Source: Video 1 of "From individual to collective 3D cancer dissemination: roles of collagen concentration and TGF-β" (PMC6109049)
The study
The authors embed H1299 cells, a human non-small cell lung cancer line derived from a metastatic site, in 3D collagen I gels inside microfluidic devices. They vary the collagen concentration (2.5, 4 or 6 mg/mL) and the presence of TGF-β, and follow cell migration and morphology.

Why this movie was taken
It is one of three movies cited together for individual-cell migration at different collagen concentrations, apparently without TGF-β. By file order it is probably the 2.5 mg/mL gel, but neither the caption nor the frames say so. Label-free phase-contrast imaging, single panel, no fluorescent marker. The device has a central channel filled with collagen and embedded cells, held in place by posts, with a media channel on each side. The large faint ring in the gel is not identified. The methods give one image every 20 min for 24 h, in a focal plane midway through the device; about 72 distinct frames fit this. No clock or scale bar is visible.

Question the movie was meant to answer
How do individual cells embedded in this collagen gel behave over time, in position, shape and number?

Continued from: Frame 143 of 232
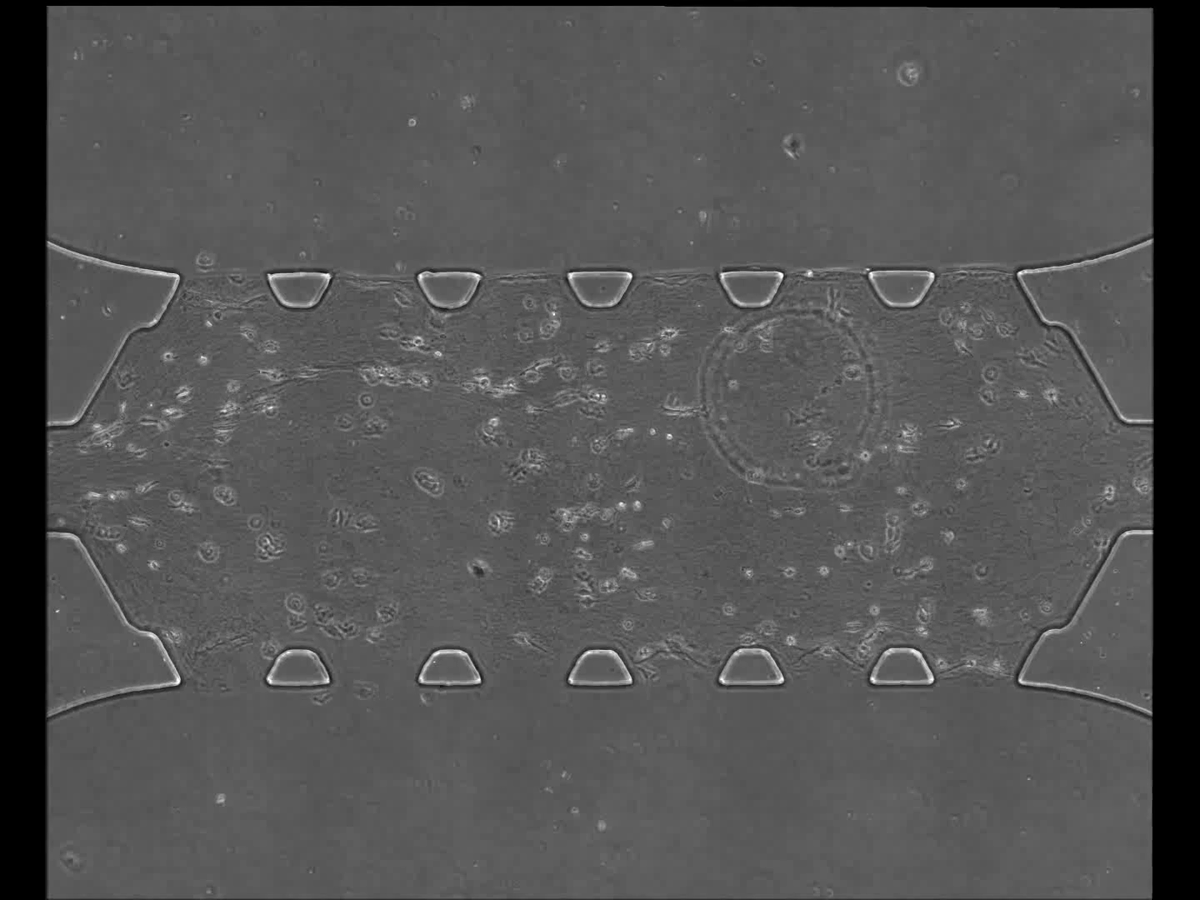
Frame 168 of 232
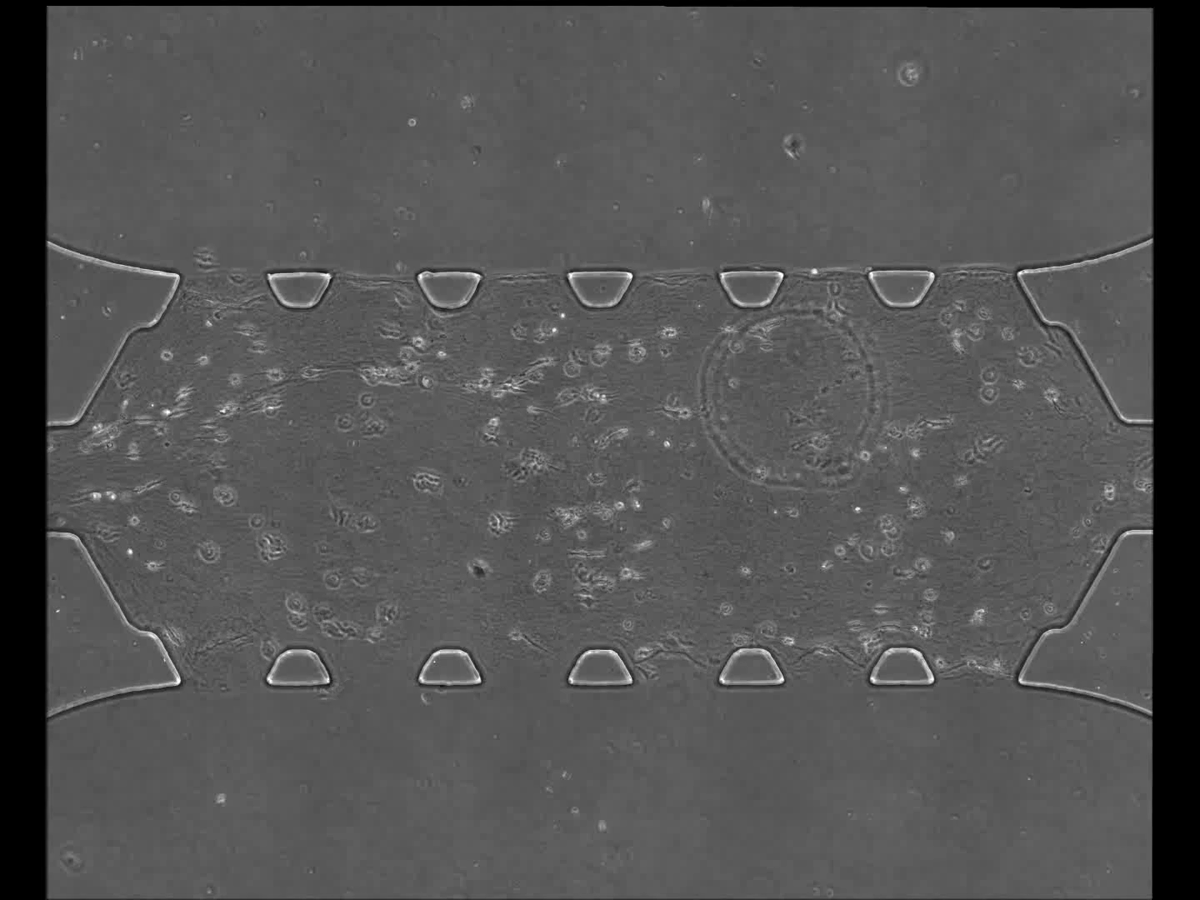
The cells continue to reshape far more than they travel over about two hours. To the right of the ring, a spindle advances nearly one body width toward the ring, while a compact group puts out processes toward it, and together they form an almost continuous string along the channel. Contact between neighbours, or pulling on shared fibrils, could align them this way. The opposite happens left of the ring, where a spindle shortens against the ring's edge, and in the upper middle of the gel, where elongated cells become rounder. Adhesions are probably releasing there, though rounding before mitosis is possible.

The upright structure below the ring resolves into several compact outlines, which favours my earlier option of a pair or small group over one forked cell; division remains unproven there. Of the two matched bodies I took for daughters below the ring, the left one darkens and collapses toward a dark speck, probably dying, so losses may offset divisions.

The outbound cell above the ring keeps its slow pace. At the upper left, the round body and crescent become two stacked, elongated bodies, as daughters respreading would. Leaving the gel has not led to fast migration. I see no clear rise in number over this interval.

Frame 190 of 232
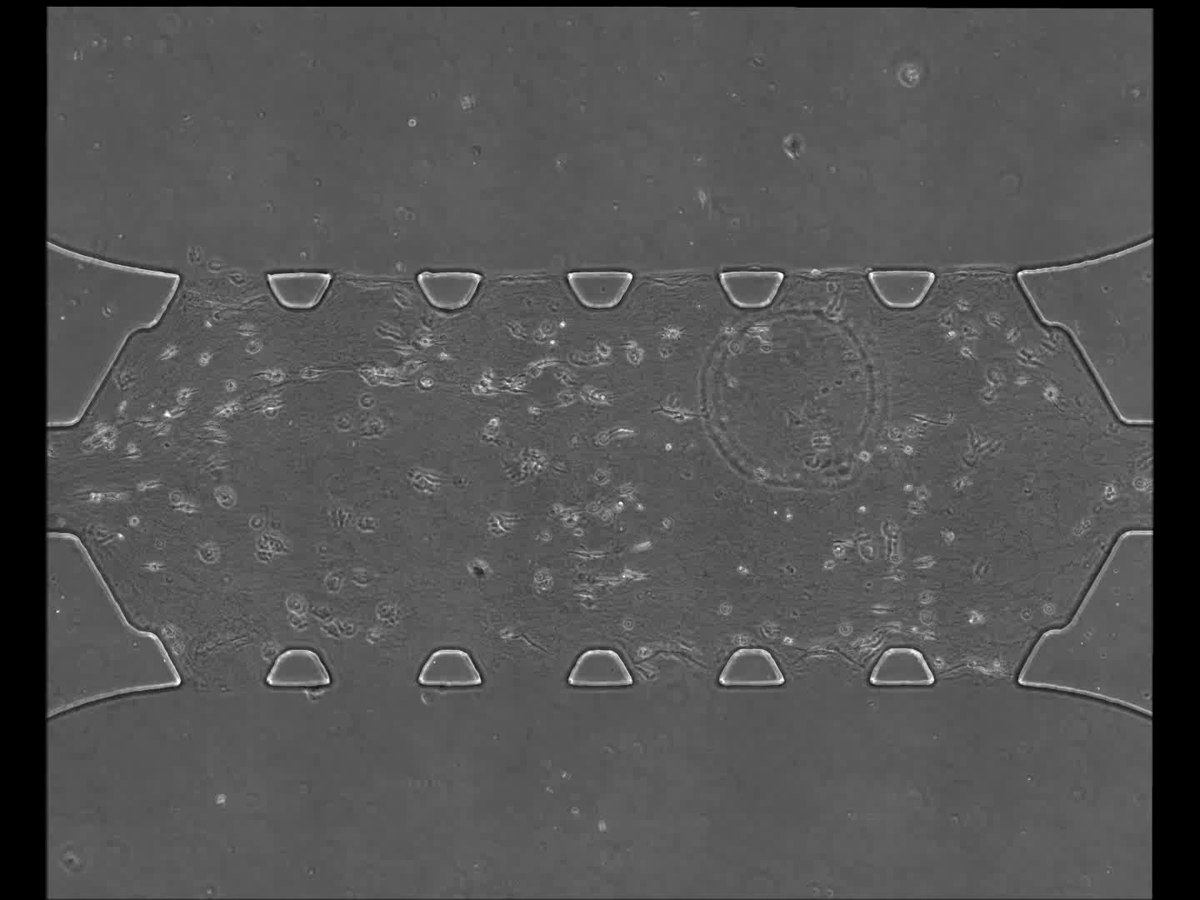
The cells below and to the right of the ring pull back together over about 1.7 hours. Their compact outlines give way to an upright, rod-like body lying across the channel, which then holds its place. Elongation of one cell or close alignment of neighbours could explain this, and it shows that the earlier separation was not lasting. It also argues that fibrils along the channel do not dictate every cell's axis.

Elsewhere, adhesions are probably being redistributed. The string to the right of the ring breaks into a spindle and separate bodies; the spindle now lies more than one body width nearer the ring, although contact with its neighbours blurs which cell moved. A nearby compact cell becomes branched, and a cell left of the ring draws into a curved spindle. Few travel far.

At the upper left, the two stacked bodies outside the gel come fully apart, the leading one slightly farther out. Following the earlier rounding and cleavage of a single body, this is best read as two daughters separating. The outbound cell above the ring creeps on slowly, and a bright cell on the border below it flattens and dulls, probably by spreading.

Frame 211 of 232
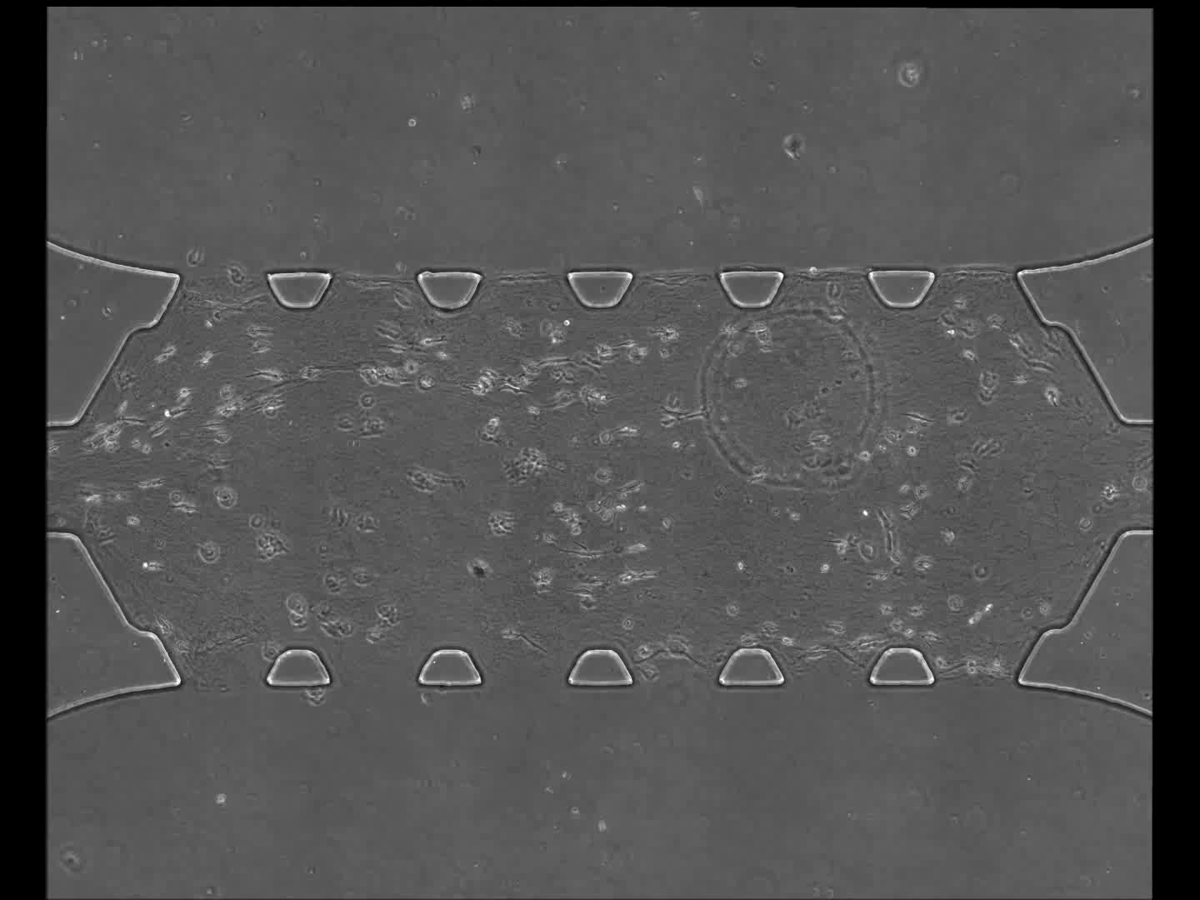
The cells keep a firm grip on the collagen and change axis and length around nearly fixed positions over about 1.7 hours. The upright rod below and to the right of the ring tilts and draws into a longer, slightly curved strand without leaving its site. In the central cluster, a thin process gradually lengthens along the channel, and a compact cell farther left draws out the same way. New adhesions at the tips, with contraction between them, probably drive this. The curved spindle left of the ring shortens, while its neighbour at the ring's edge becomes more clearly forked, so protrusions still compete rather than settle into one front.

Above the last lower post, bright compact bodies become an oblique, bright pair or rod; this could be division, but a similar rod lay there at the start, so stretching or two neighbours aligning fits too.

Outside the gel, the cell above the ring creeps only slightly farther. At the upper left, the leading daughter stays put while the other moves back to the gel edge and joins a neighbour there, so these sisters take opposite directions and give no sign of a shared outward cue. The border cell I saw flatten is compact and bright again, so that spreading was temporary.

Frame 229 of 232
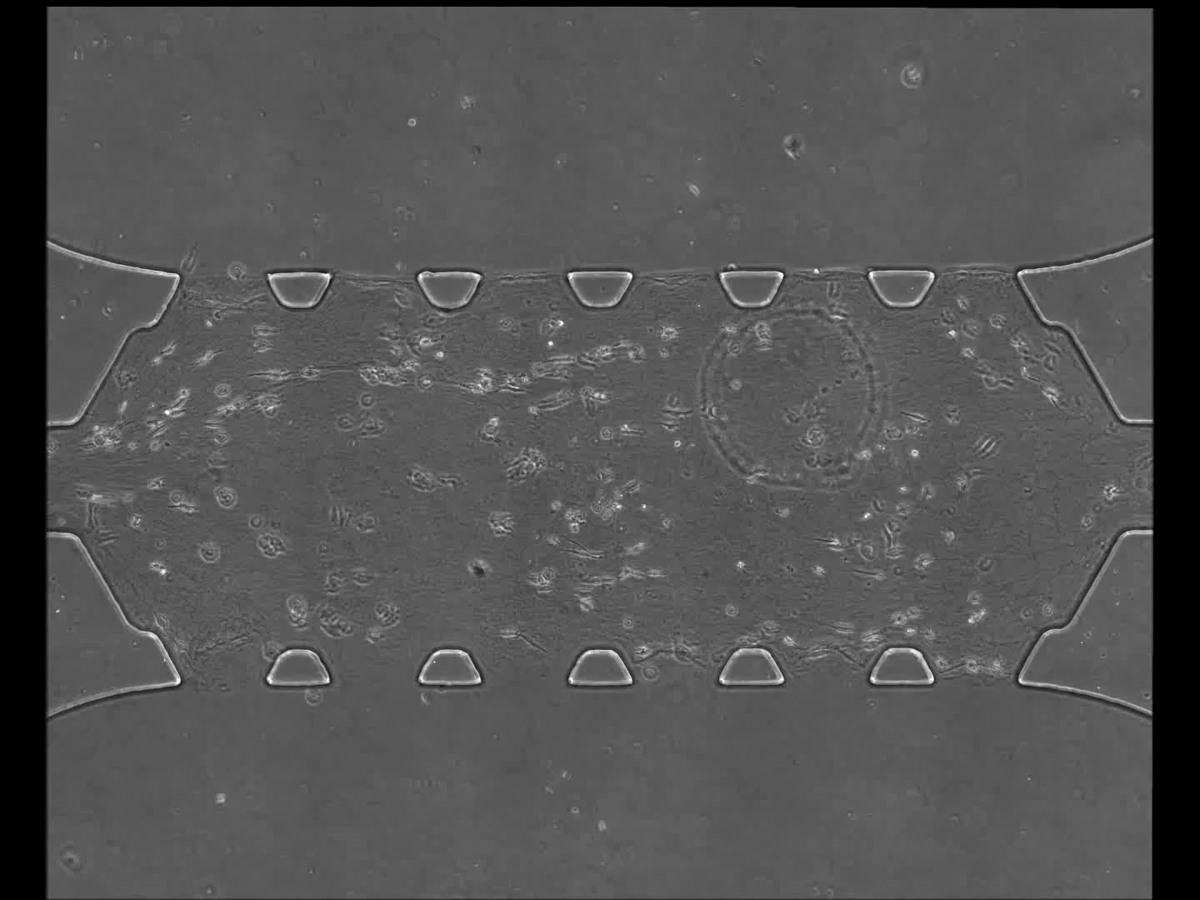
Some cells let go and shorten over a little more than an hour, bringing the film near its end with most still close to where they began. Below and to the right of the ring, the long strand contracts in steps into a short, compact group at the same site, so its stretch again produced no travel. The forked cell at the ring's left edge also pulls in its process. Adhesions at the tips probably fail while actomyosin keeps pulling. Others do the opposite: near the left end of the gel, a recently round cell keeps drawing out obliquely at both ends. Above the last lower post, the bright rod widens, dulls and becomes a cluster of compact bodies. Separating neighbours or a finished division would both fit.

A cell inside the ring becomes round and better defined, from rounding or a small height change. Outside the gel, the leading upper-left cell draws into an upright spindle, and the cell above the ring brightens and creeps slightly outward, so both still look alive. Overall, shape turnover far exceeds displacement for most cells. Distinguishable bodies in the gel are now roughly 15-30% more numerous than early in the film, so modest growth is likely, though separating neighbours and cells entering focus also add to that count.

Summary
H1299 cells grip collagen fibrils through integrins and pull with actomyosin. Travel requires one lasting front, a releasing rear, and pores that are wide enough or opened by proteases; these mechanisms are known from other work. In a related microfluidic study H1299 cells also moved slowly in collagen, at about 3-4 µm/h (PMC5293277). The film holds 54 distinct images, so times below use 20 min each, about 17.7 h in all; if it spans the full 24 h, they lengthen by about a third.

At the start, round and spindle-shaped cells share the gel, and a few already lie just outside it. By about 2.7 h (frame 36), one cell below the ring has become two. From about 5 to 15 h (frames 61-190), most cells elongate, branch, shorten and realign around nearly fixed sites, while a second cell below the ring also becomes two (frames 61-121). Near 6 h (frame 85), a cell beside the post above the ring crosses the gel edge, and it creeps about five body widths outward by the end. Between about 9 and 15 h (frames 121-190), a cell already outside the gel at the upper left rounds up and probably divides. Near the end (frame 229), a long strand has shortened at its original site.

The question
Largely answered for shape and position, partly for number. Position: most traceable sites shift by less than one body width. The clearest travel is one cell moving out from the upper gel edge (frames 85-229), one sliding nearly three body widths along the border before reversing (frames 1-104), and the two likely daughters below the ring, which end about five body widths apart inside the gel. Shape: individual cells switch reversibly between round, spindle and branched forms. Number: distinguishable bodies rise by roughly 15-30%, and at least three cells probably divide (two below the ring, one outside the gel at the upper left), while a few others darken to fixed specks and probably die. Overlap and vertical movement keep the exact count open. In the two companion films the cells look rounder, their outlines change about a third as much from image to image, and the same count stays flat. That would fit an effect of gel density, but none of the films states its concentration.

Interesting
1. Single cells travel farthest at the gel edge (frames 1-229). Weaker confinement, a firm surface or a nutrient gradient could help. I am confident of the outward shift in one cell and unsure of the cause; the border cell reversed, and one upper-left daughter returned to the gel edge, which argues against a strong outward cue. Confocal tracking with serum in only one media channel, and with an adhesion-blocking coating, would separate these options.

2. Left of the ring, cells keep forming a string along the same faint line (frames 1-229). It could be an aligned collagen bundle or a gel fold that guides or holds them. The persistence is clear; the guidance is a guess. Reflection or second-harmonic imaging, with filling direction varied, would test it.

3. Likely daughters have different fates. One pair below the ring disperses inside the gel; in the other, one body collapses to a dark speck (frames 143-190). Elsewhere some compact groups only become more lobed, as if daughters stayed together or neighbours overlapped. The separations are clear; their origin in division is likely but unproven. A nuclear H2B reporter with z-stacks and a death dye would show divisions and losses, and mixing two fluorescent populations would distinguish clonal growth from aggregation.

